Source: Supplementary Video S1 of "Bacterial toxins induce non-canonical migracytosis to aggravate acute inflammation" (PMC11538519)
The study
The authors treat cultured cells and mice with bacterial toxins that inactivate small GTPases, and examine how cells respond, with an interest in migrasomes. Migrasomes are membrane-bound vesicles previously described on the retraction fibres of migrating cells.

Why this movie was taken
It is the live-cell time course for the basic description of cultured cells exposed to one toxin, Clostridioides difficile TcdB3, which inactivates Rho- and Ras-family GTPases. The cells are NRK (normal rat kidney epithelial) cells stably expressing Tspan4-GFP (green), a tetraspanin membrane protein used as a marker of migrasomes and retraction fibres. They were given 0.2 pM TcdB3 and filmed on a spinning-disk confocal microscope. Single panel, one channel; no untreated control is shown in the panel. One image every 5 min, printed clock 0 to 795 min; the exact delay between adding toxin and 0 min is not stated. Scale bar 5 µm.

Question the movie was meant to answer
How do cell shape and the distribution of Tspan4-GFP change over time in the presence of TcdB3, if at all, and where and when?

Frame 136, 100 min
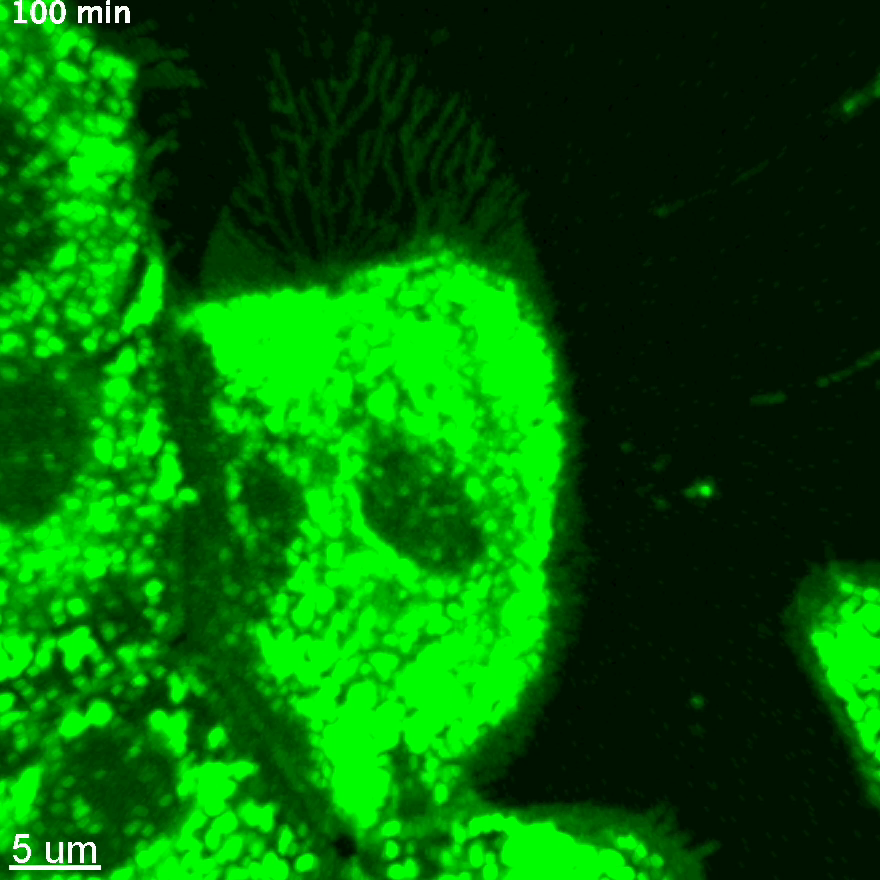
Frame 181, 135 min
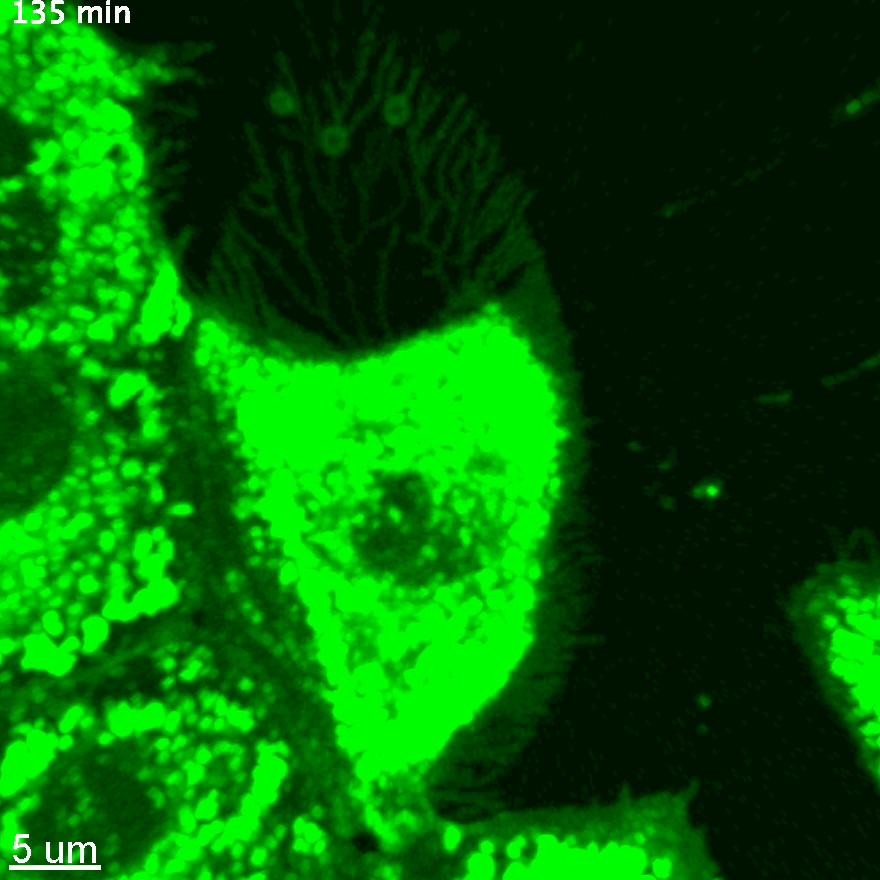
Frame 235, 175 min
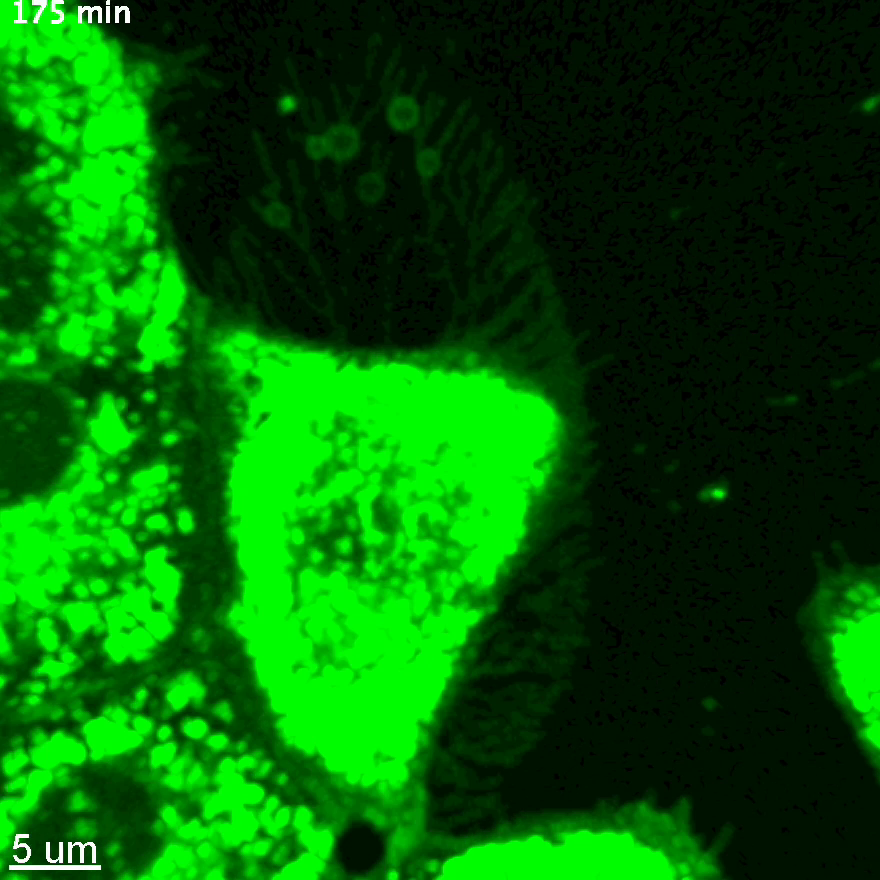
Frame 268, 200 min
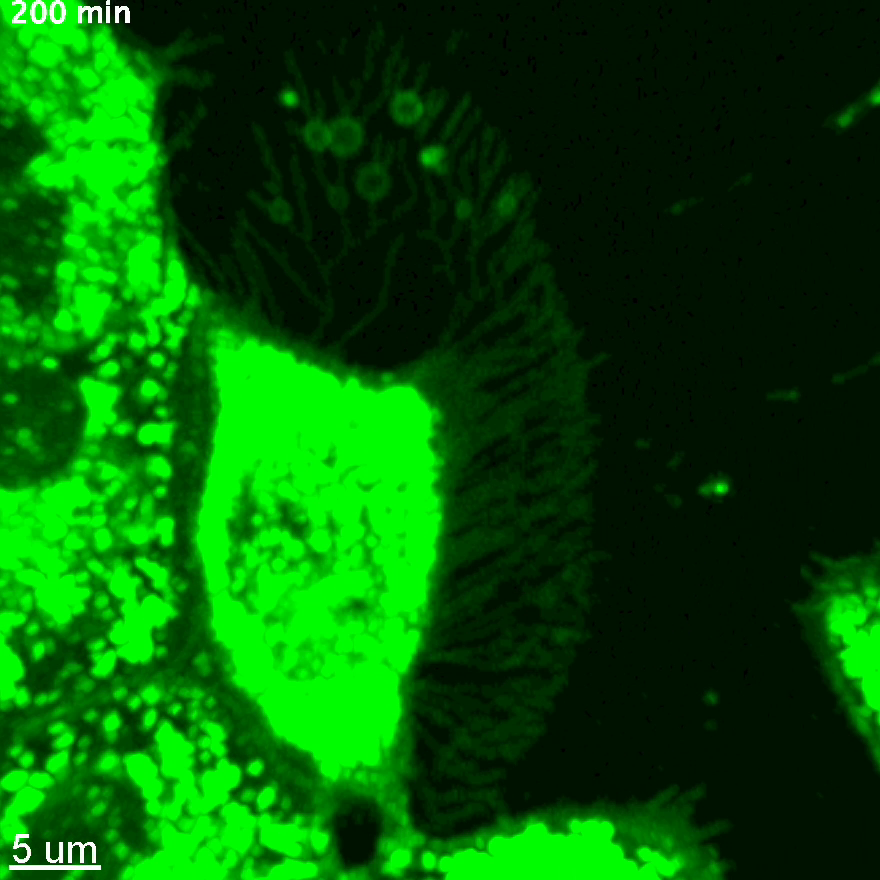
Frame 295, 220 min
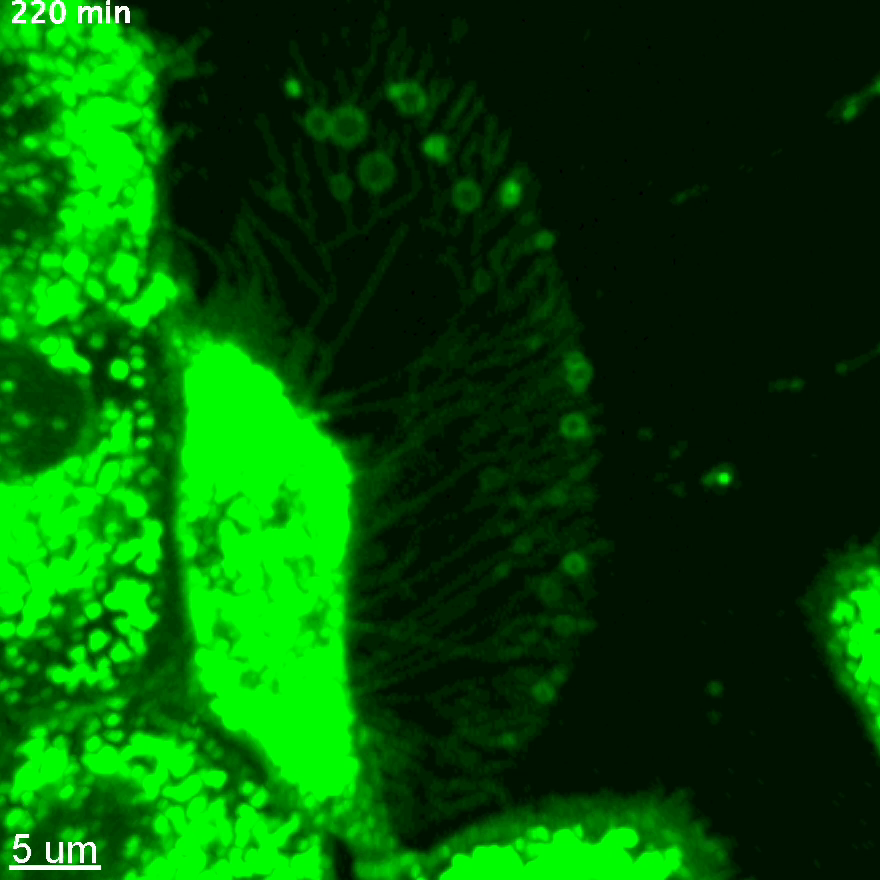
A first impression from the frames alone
In-place contraction, without migration, leaves a dense fibre field and a migrasome-like vesicle array. Seen: the cell body withdraws from fixed outer boundaries with no sustained protruding front; Tspan4-GFP fibres lengthen by retraction, and hollow swellings arise on them by 110-135 min in the fan and from about 210 min on the later-exposed margin. Background: migrasomes were described on fibres of migrating cells. Inference: membrane left under tension by failing adhesions may be enough, and directed migration may not be needed. The same sequence occurs twice in one cell at different times, which links swelling to local retraction rather than to a single time point.

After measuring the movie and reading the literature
Shrinking toxin-treated cell leaves vesicle-studded fibres in place
A cell poisoned by a C. difficile toxin draws back without crawling, leaves its old outline as a field of fibres, and hollow vesicles swell on those fibres in successive groups; this is the main result of the source paper.

The observation is real, in one cell of one movie. In the toxin-treated NRK cell the outer edge of the original footprint stays almost where it was while the body draws back from it, after correcting for stage drift. The body shrinks from about 540 to 50 um2 in a fixed box over 270 min. There is no lasting protruding front, only a brief outward move of the upper edge in the first 45 min. 'In place' is slightly too strong, because the body collapses toward its neighbours.

Fibres appear first and vesicles later. In the fan, spots start at about 105-130 min and become rings. On the long margin, fibres are bare at 190 min, spots arise at 200-220 min, and rings follow by 230-240 min. A third group, not in the reader's note, appears on inner-left fibres at 350-390 min. In liver movie S2 puncta stay behind as stained material withdraws, by eye; my spot count there did not support it.

The cause cannot be tested here: no movie perturbs tension or adhesion and none is untreated. The interpretation has three parts. That migration is not needed is supported, and is the headline of the source paper, which shows this same cell in Fig 1f. The checks the reader asked for are largely there: mock and enzyme-dead toxin lack the arrays, and the vesicles have migrasome markers and ultrastructure.

That tension from failing adhesions may be enough is opposed by the paper: TcdB1, TcdA and TcsH retract cells yet give mock-like vesicle numbers, and SMS2 inhibitors leave fibres with few vesicles. Retraction is probably needed here but not sufficient.

That local retraction sets the timing remains open. Groups separated by 100 min or more argue against a single cell-wide clock. But lags vary widely. I first saw all 17 margin births within 195-235 min; choosing sites at later times gave 5 of 11 and 4 of 15, so much of that apparent synchrony came from how sites were chosen. A constant local lag fared no better. Tension-driven swelling of fibres is already known.

What is left is modest: separate regional groups in one cell, which sit uneasily with the paper's sentence that vesicles form in one concentrated period. The core finding is already explained by its source and scores low.

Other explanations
1. Retraction and membrane tension alone are enough (the reader's stronger inference). For: a tension jump swells a pulled membrane tube. Against: TcdB1, TcdA and TcsH retract NRK cells but give mock-like numbers (Fig 2a,b); SMS2 inhibitors leave fibres but cut vesicles (Fig S6); RhoA/B/C knockdown lowers numbers (Fig 3b; that experiment concerns canonical migrasomes). Likelihood 0.1.
2. Ordinary migration. For: the body ends displaced toward its neighbours. Against: no advancing front, body shrinks several-fold and rounds. Likelihood 0.07.
3. One cell-wide clock. Against: three groups spread over about 250 min in one cell. For: many margin births cluster near 200-240 min, though selection exaggerates this. Alone 0.1.
4. Blebs or debris of a dying cell. Against: vesicles sit on fibres away from the body; the paper's TEM and markers fit migrasomes. Likelihood 0.05.
5. Drift, focus or display artefact. Against: drift measured, sequence visible in raw frames. The background rises from about 300 min, so late counts are less safe, but the third group is visible by eye. Likelihood 0.02.

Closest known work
PMC11538519 (source; opened) is nearest: same cell, same claim, with controls. What is left as new is only the separate regional groups in one cell.
PMC9950420 (opened, passages): two-stage migrasome formation in NRK-TSPAN4-GFP cells, and a tension jump that swells a pulled tube; same fibre swelling, but no toxin.
PMC11900186 (opened, passages): hypotonic shock bulges existing retraction fibres, over 80% at junctions; no toxin-driven retraction.
PMC12614892 (search abstract only): migrasome-like vesicles by hypotonic shock plus cytoskeletal disruption; different stimulus.
PMC7400516 (search hit only, not opened): ROCK1 as a regulator of migrasome formation.

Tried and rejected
Drift: registration on weak debris was unreliable, one tracker crashed, one jumped to another object. The first birth-time list was rejected because vesicles were taken for cell body, giving false exposure times of 415-440 min. Edge readings after about 180 min break at gaps between fibres and are not used for the outer margin.
Near-synchronous margin births: rejected as a firm claim. At 235 min selection the birth SD was 10.6 min against a lag SD of 32.7; at 300 min it was 23.7 against 28.1, and at 375 min 41.9 against 34.4 (middle threshold).
Constant local lag: not supported either. Fan r=0.85 at 235 min selection fell to 0.10 and 0.04 at later selections.
Burst of fast retraction before each group: rejected, since the fan withdrew at a steady roughly 10 um/h from 60 to 120 min.
Spot counts in S2 did not show the increase seen by eye.

